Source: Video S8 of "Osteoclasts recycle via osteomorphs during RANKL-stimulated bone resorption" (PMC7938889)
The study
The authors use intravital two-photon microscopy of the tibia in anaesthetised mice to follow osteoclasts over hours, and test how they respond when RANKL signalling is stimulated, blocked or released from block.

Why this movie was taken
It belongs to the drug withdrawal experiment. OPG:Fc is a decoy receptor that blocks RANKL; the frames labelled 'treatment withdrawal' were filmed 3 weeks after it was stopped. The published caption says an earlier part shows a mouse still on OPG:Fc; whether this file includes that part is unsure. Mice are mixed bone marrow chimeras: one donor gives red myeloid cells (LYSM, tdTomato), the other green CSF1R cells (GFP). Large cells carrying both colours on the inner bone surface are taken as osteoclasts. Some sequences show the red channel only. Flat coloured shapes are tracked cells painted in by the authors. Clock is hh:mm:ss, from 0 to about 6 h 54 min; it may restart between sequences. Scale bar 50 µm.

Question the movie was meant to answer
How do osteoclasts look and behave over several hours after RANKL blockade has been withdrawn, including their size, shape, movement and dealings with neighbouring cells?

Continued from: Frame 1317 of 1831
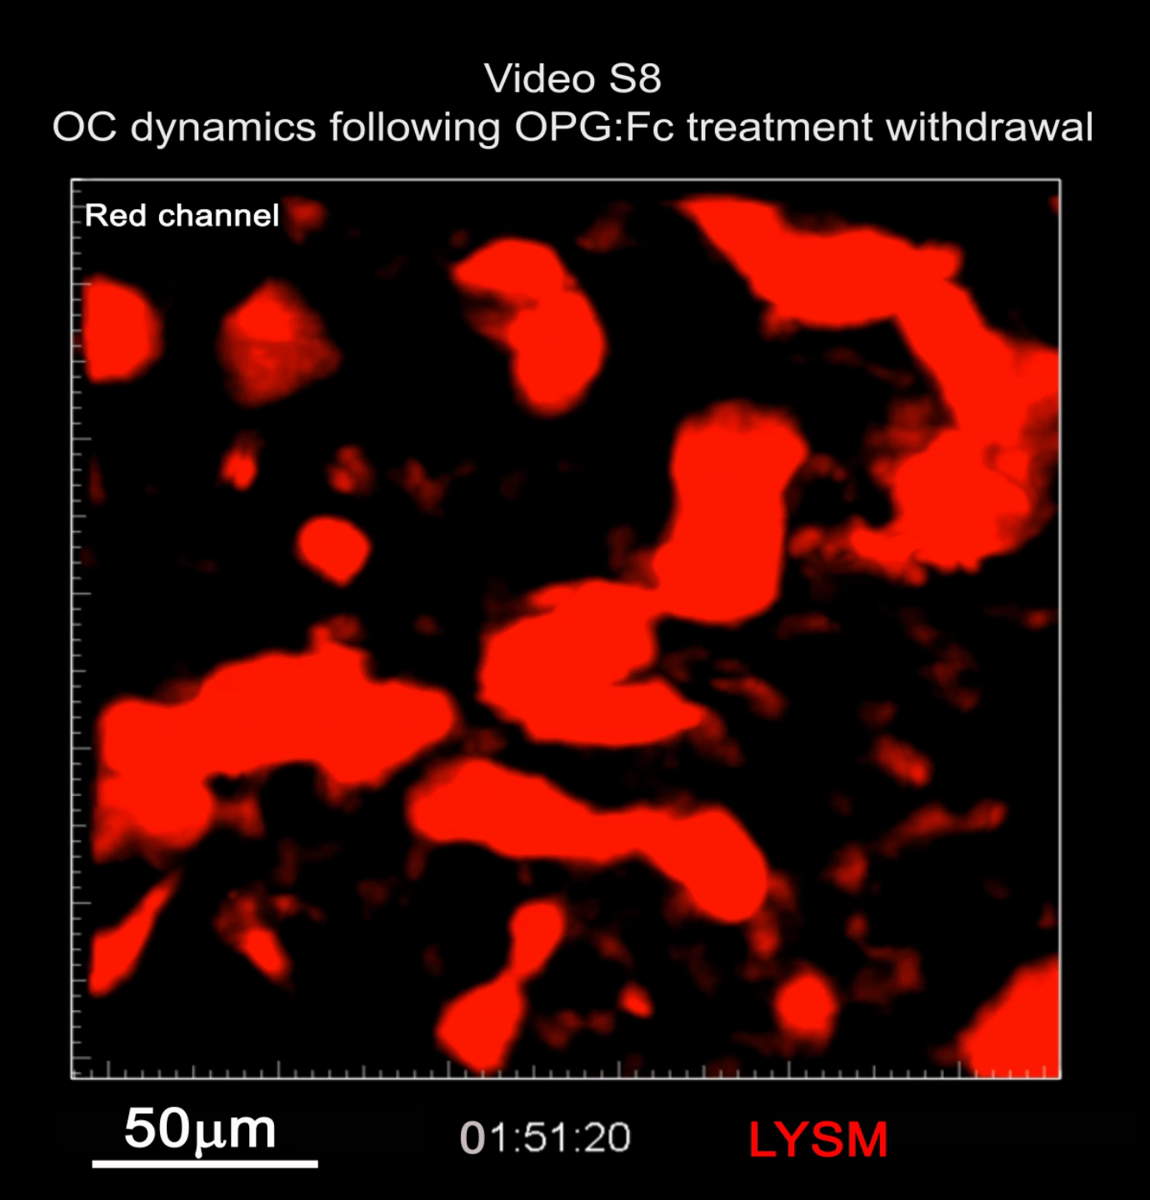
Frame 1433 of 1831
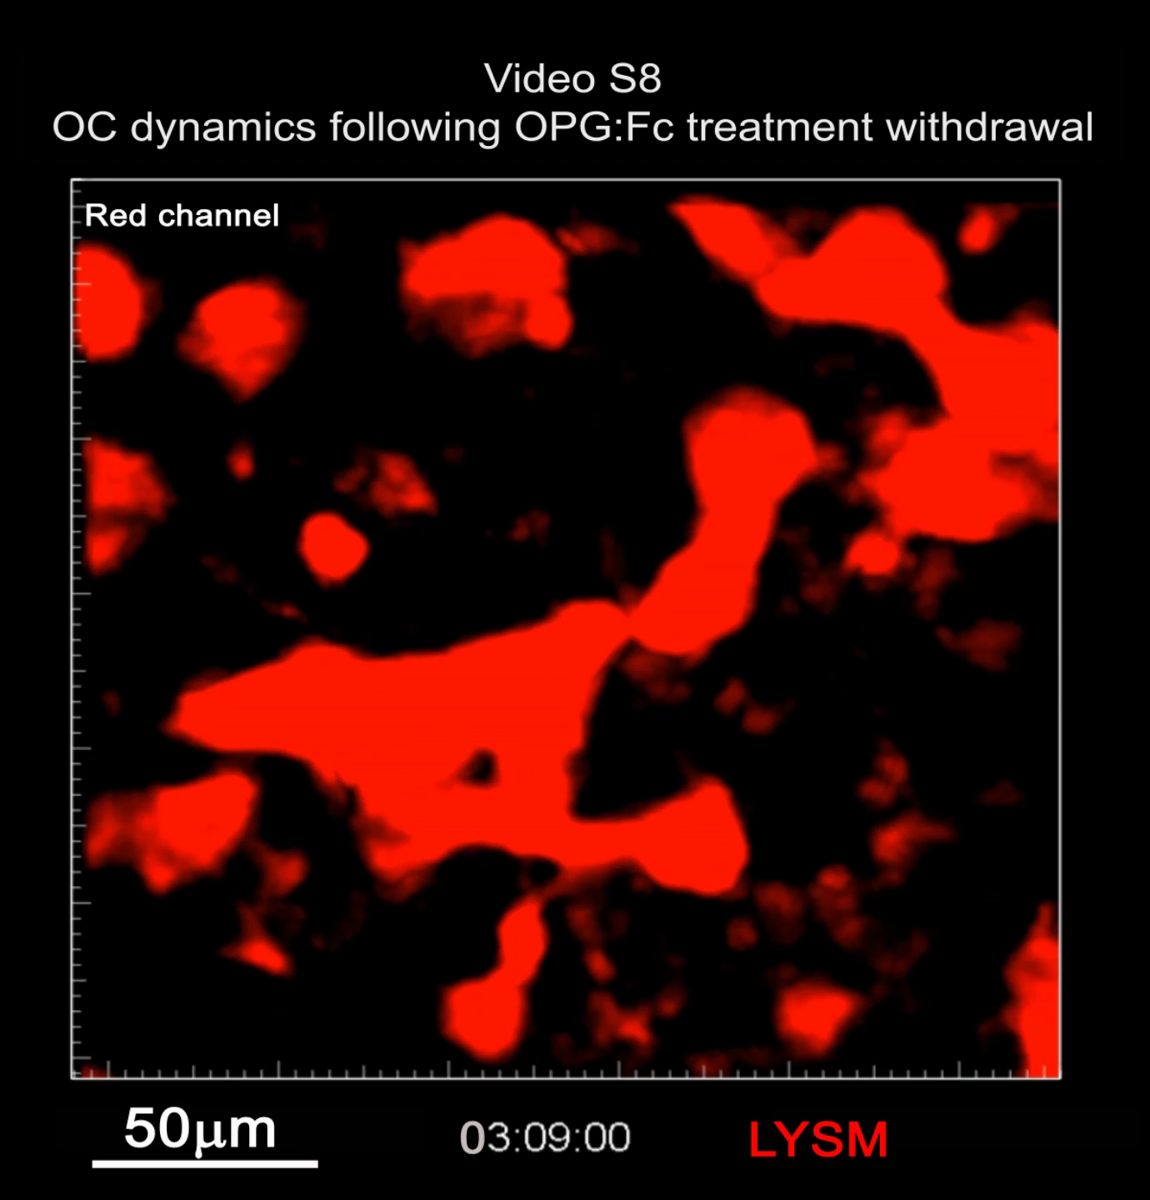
The osteoclasts assemble their network in sequence, and the left-hand cell appears to move into it. Its blunt front almost touches the central osteoclast at 2:04, meets it narrowly by 2:15 and shares a broad body by 2:21 to 2:31, so the join widens within about 15 minutes. Its rear still seems to touch the body left behind at 2:31, but the gap is clear by 2:42, so here too the new join precedes the break. The rear then tapers forward, probably by actomyosin contraction.

The lobed cell joins at two places, beneath the central cell and beside the left-hand one, enclosing a small hole that persists to 3:09. The central cell's free finger is drawn into the thickening bridge and the outline straightens, consistent with shared tension, although the neck to the upper osteoclast stays slim.

The dumbbell stretches a faint strand back toward the lobed cell by 2:31, perhaps early contact before "Recycling 2". The unmarked two-lobed osteoclast broadens without dividing, so fission there looks unlikely.

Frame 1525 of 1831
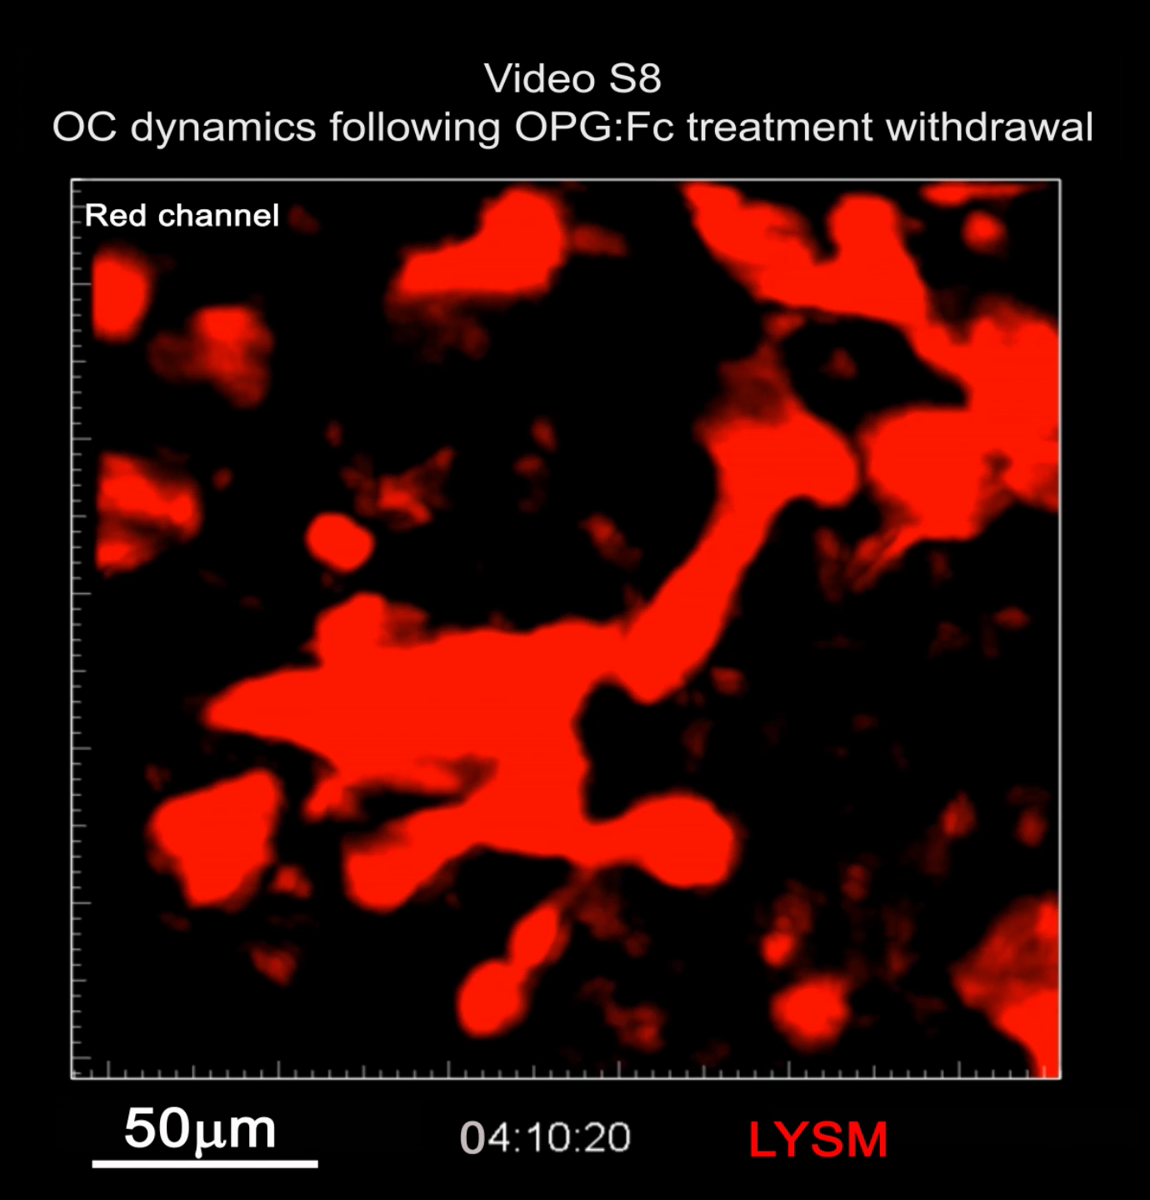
The osteoclasts strengthen one join while peeling open another and reaching for a new partner. The central-to-upper neck is still slim at 3:30 but becomes a thick bridge by 3:49, so it widens within about 20 minutes after more than an hour as a slim link. The small hole beneath the network meanwhile lengthens from 3:30 and opens outward by 3:41, freeing the lobed cell's side contact while its central link stays broad. Probably adhesions yield along one edge as shared cytoplasm reinforces the other joins.

The upper osteoclast pushes a blunt lobe toward its large neighbour from about 3:41, then adds a dim, veil-like extension toward that cell's bridge by 4:10. The approach therefore looks active, perhaps driven by actin, but a gap to the neighbour's body remains.

A separate scrap above the left-hand part of the network touches it by 3:41 and becomes a broad bump by 4:10. It may be a small myeloid cell joining, or a lobe entering the imaged depth. The dumbbell's waist fades by 3:59 and returns, so narrowing there need not mean fission.

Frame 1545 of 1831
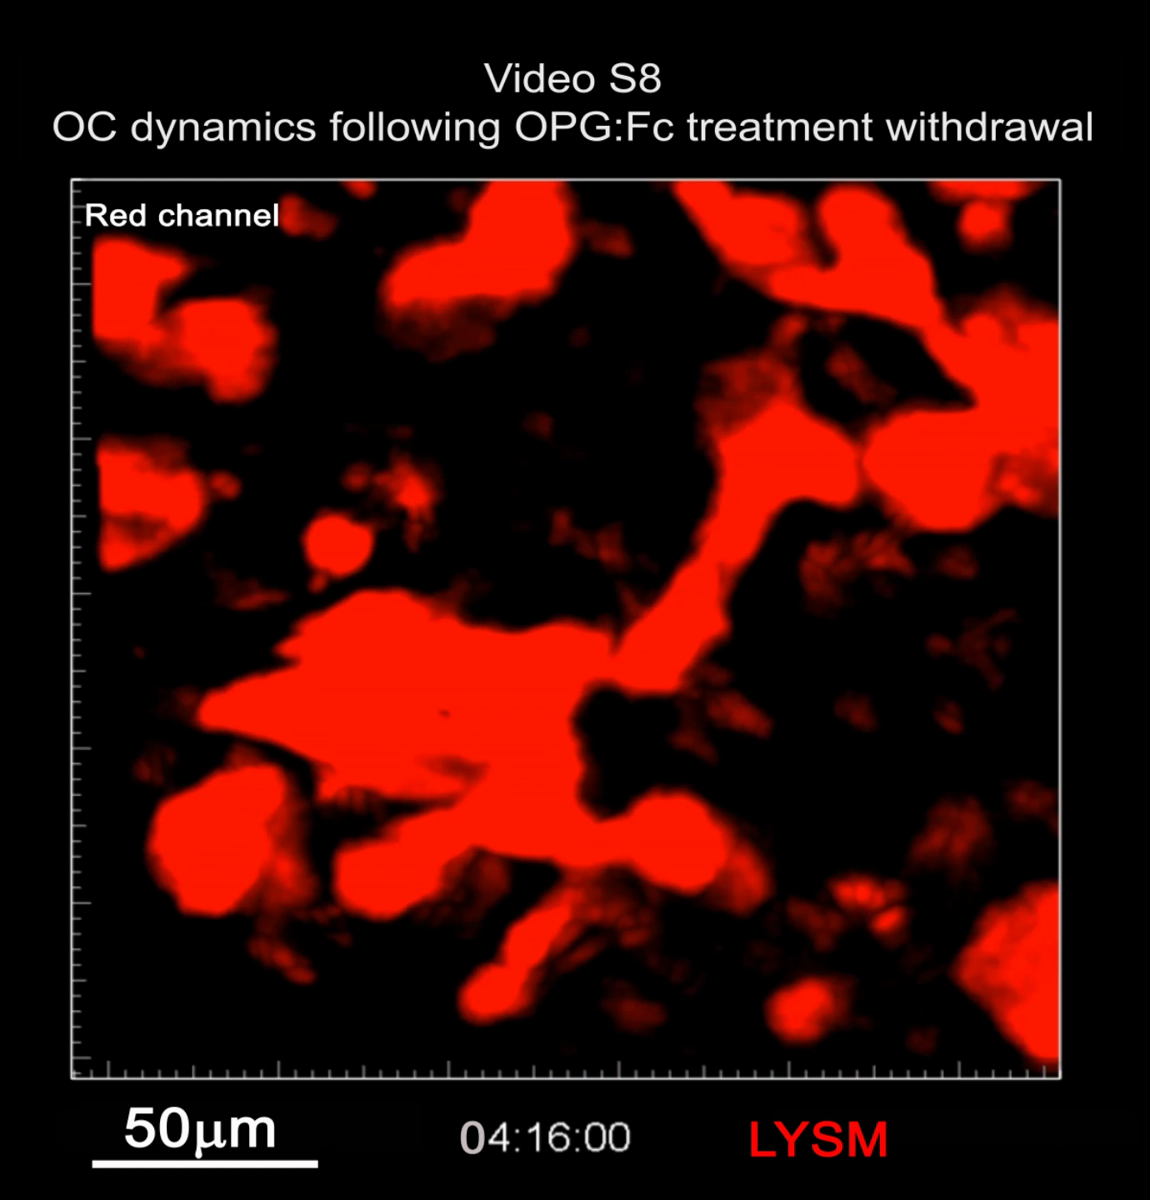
The osteoclasts keep their connections until at least 4:13, and the authors' map at 4:12 counts four cells: one large network, the long upper osteoclast with its recycled body, the compact body released at 2:26, and the dumbbell. One fewer than at 1:51 fits two fusions and one fission. The large neighbour that the upper osteoclast approaches is thus the end of the long cell built from the central cell's released body, so a former part of one partner may become a new partner again.

By 4:16 that gap is nearly closed and the arm's root is sharply notched, perhaps as tension shifts toward the new contact. The dumbbell's waist disappears and the network's bump fills out. Yet distant cells also become fuller after 4:13, so a depth shift probably contributes. The map assigns the bump to the network without marking a fusion, which leaves my joining-cell idea unproven, and excludes the upper osteoclast's dim veil.

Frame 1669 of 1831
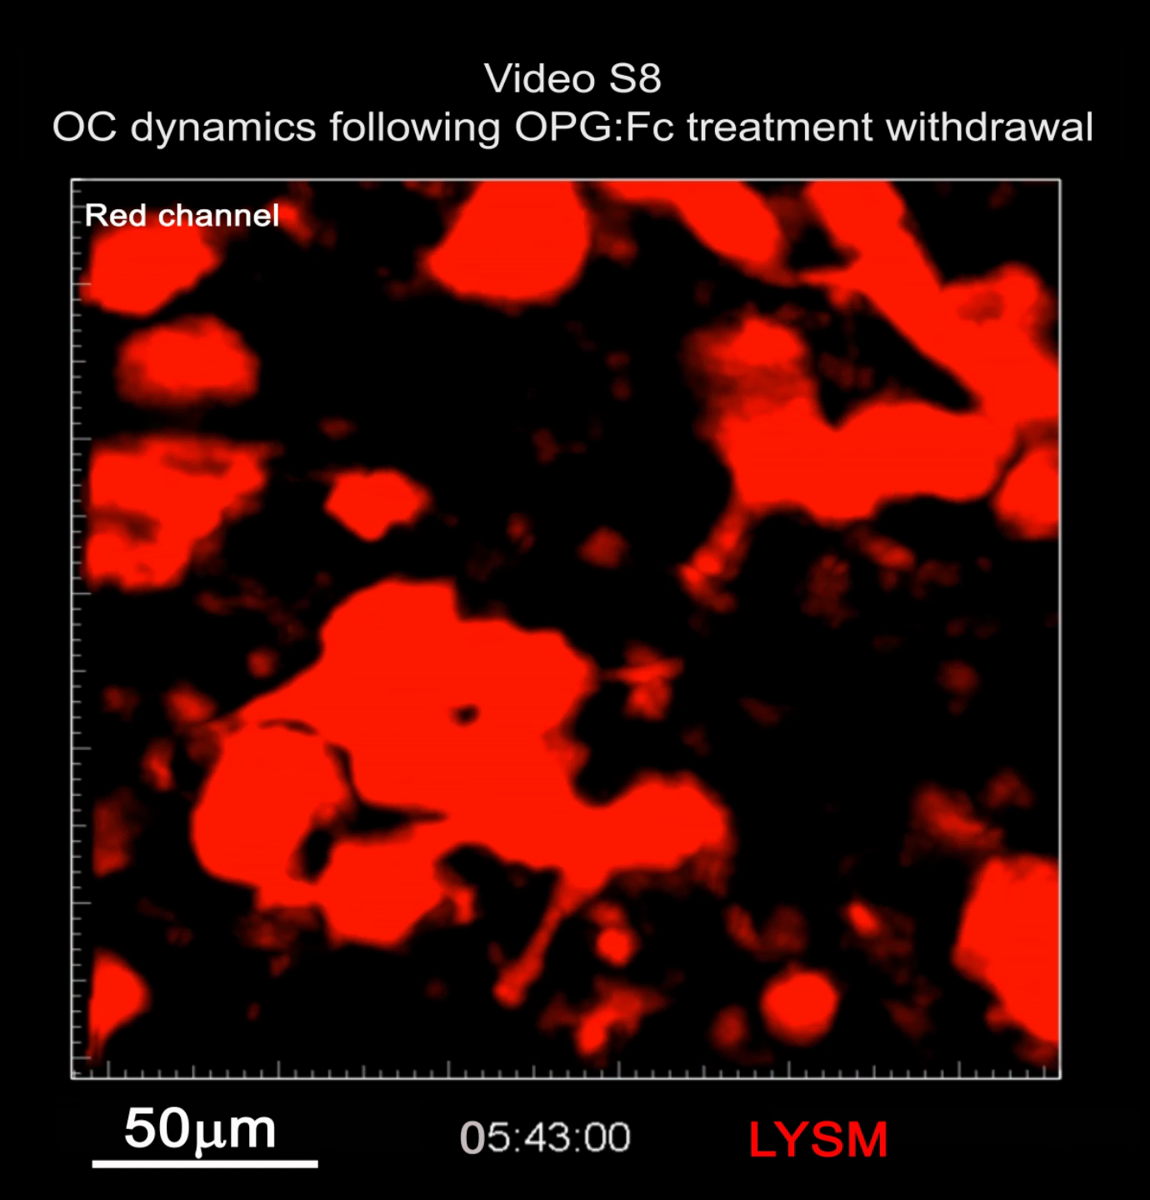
The osteoclasts complete a partner exchange, and the new join comes first. The upper osteoclast meets its large neighbour by 4:22 and shares a broad body by 4:30, while its arm to the central cell stays thinly attached, tapers to a strand by about 5:01 and beads. It still reaches toward the central cell at 5:29, then shrinks to a short remnant by 5:43, probably by actomyosin contraction once the tether fails. The neighbour, the recycled end of the long upper osteoclast, also starts to leave that cell: a cleft opens between them from about 5:12 and leaves only a slim contact by 5:43.

The compact cell touches the central osteoclast by about 5:01, yet a thin cleft between them is visible afterwards and persists, narrower, at 5:43. That fits adhesion before fusion. It meets the lower lobe by 5:15 as the lobe's own neck to the network narrows, perhaps preparing a second exchange.

The spindle joins the network between about 4:44 and 4:56, then thins to a process still attached at 5:43, favouring gradual absorption.

The central cell's small hole widens, then shrinks, perhaps a vacuole or an unsealed gap.

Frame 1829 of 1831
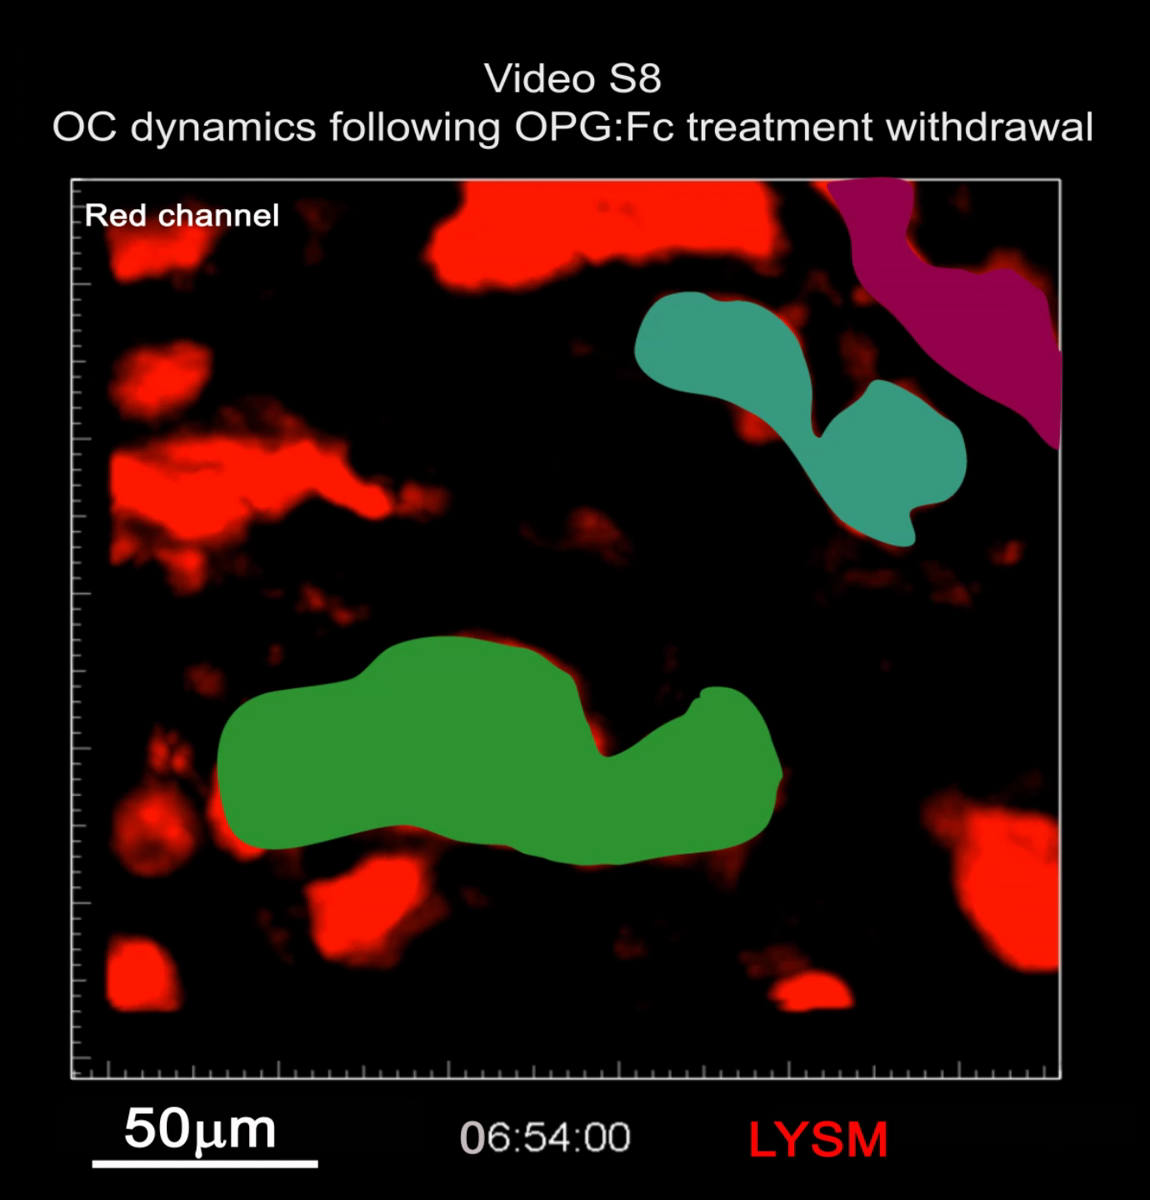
The osteoclasts finish redistributing cell bodies. The large neighbour, the recycled end of the long upper osteoclast, is fully apart from that cell by about 6:00 and stays with the upper osteoclast. It then rounds up as the link between them narrows, probably through cortical contraction. A released body can thus serve two partners in turn, though saturated tdTomato cannot prove that cytoplasm passed through.

The lower lobe's last link to the network breaks between 6:00 and 6:06. A map at 6:09 then counts five cells: the central osteoclast, the compact cell still drawn as separate, the released lobe, the upper pair as one new cell, and the long upper osteoclast. The compact cell's cleft closes gradually, from partial at 6:23 to a faint trace at 6:35 and none at 6:46, which favours slow widening of a join after adhesion. The central cell's hole shrinks to a faint mark, while the lobe retracts its side arm and compacts across a clear gap.

The final map shows three cells, since the compact cell is now inside the central one, but it leaves the released lobe unpainted and so undercounts fission's products. The spindle's process is gone by 6:06, with many dim cells; absorption or lost depth could explain this.

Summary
Osteoclasts form by fusion of myeloid precursors under CSF1R and RANKL signalling. During OPG:Fc the bone surface shows mostly small, branched tdTomato cells, with no marked fusion or fission in 49 minutes. Three weeks after withdrawal, already large osteoclasts repeatedly join and split while most stay in place. Times here follow the replay; the first showing stamps identical images 7 to 32 minutes earlier. From five mapped cells, the central osteoclast joins the upper one (broad by 0:13), then its bridge to a distant body thins and parts at about 1:04. That body joins the long osteoclast ("Recycling 1", 1:12 to 1:22), and an arm of the lobed cell detaches by 1:14. The left-hand and lobed cells join the centre at about 2:15 to 2:31, and a compact body is left behind by 2:42. By 4:22 the upper osteoclast has joined the recycled body; it then loses its central link by 5:43, and that body leaves the long cell by 6:00. The detached arm rejoins at about 4:44 to 4:56 ("Recycling 2"). A lobe is released by 6:06, and the compact body rejoins gradually ("Recycling 3", no cleft by 6:46). The maps count five, six, five, four, five and three cells, the last omitting the lobe. Contraction, adhesion and fusogenic proteins probably drive this; none was imaged.

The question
The movie answers partly. After withdrawal the osteoclasts are large, roughly 50 to 120 µm, and up to about 160 µm when networked, lobed or elongated and often bridged. They reshape over minutes while moving little overall. They fuse, split and take fission products back, best shown by the maps at 0:00, 1:05, 1:51, 4:12, 6:09 and 6:54. About three quarters of the tdTomato area lies in bodies at least 15 µm wide, against under a third during OPG:Fc, so size clearly differs between the two fields. They are single fields filmed for different times, with fading in the treated one and no untreated control, so withdrawal as the cause of the dynamics is not shown. Large osteoclasts stimulated with soluble RANKL also fuse in the same study. Mixed GFP and tdTomato at the end cannot prove these fusions, because most joining cells already held both at the start. Resorption was not measured.

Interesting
1. New joins tend to come before old links break: 0:13 before 1:04, about 2:21 before 2:42, and 4:22 before both 5:43 and 6:00. The detached arm at 1:14 had no obvious new partner, so this is not a rule. A new partner may supply the pull that severs the old link. Fairly sure of the order, unsure of the cause. Test by laser-cutting bridges or inhibiting myosin II, and scoring order across many cells.

2. The upper osteoclast had almost no GFP at the start and still under 1% of its area at the end, although it was drawn as one cell with GFP-bearing partners for hours; GFP covered over half of its last partner. Fusion may be brief or restricted, or the joins only adhesion, though depth could dim it. Moderate confidence. Test with photoactivated cytoplasmic and membrane dyes, unsaturated and in 3D.

3. One released body served two partners in turn (joining at 1:12 to 1:22 and at 4:22, parting from the first by 6:00). Recycling might pass nuclei between osteoclasts, making their nuclear content variable. Fairly sure of the path, unsure about nuclei. Test with donor-specific nuclear reporters and long-term tracking.

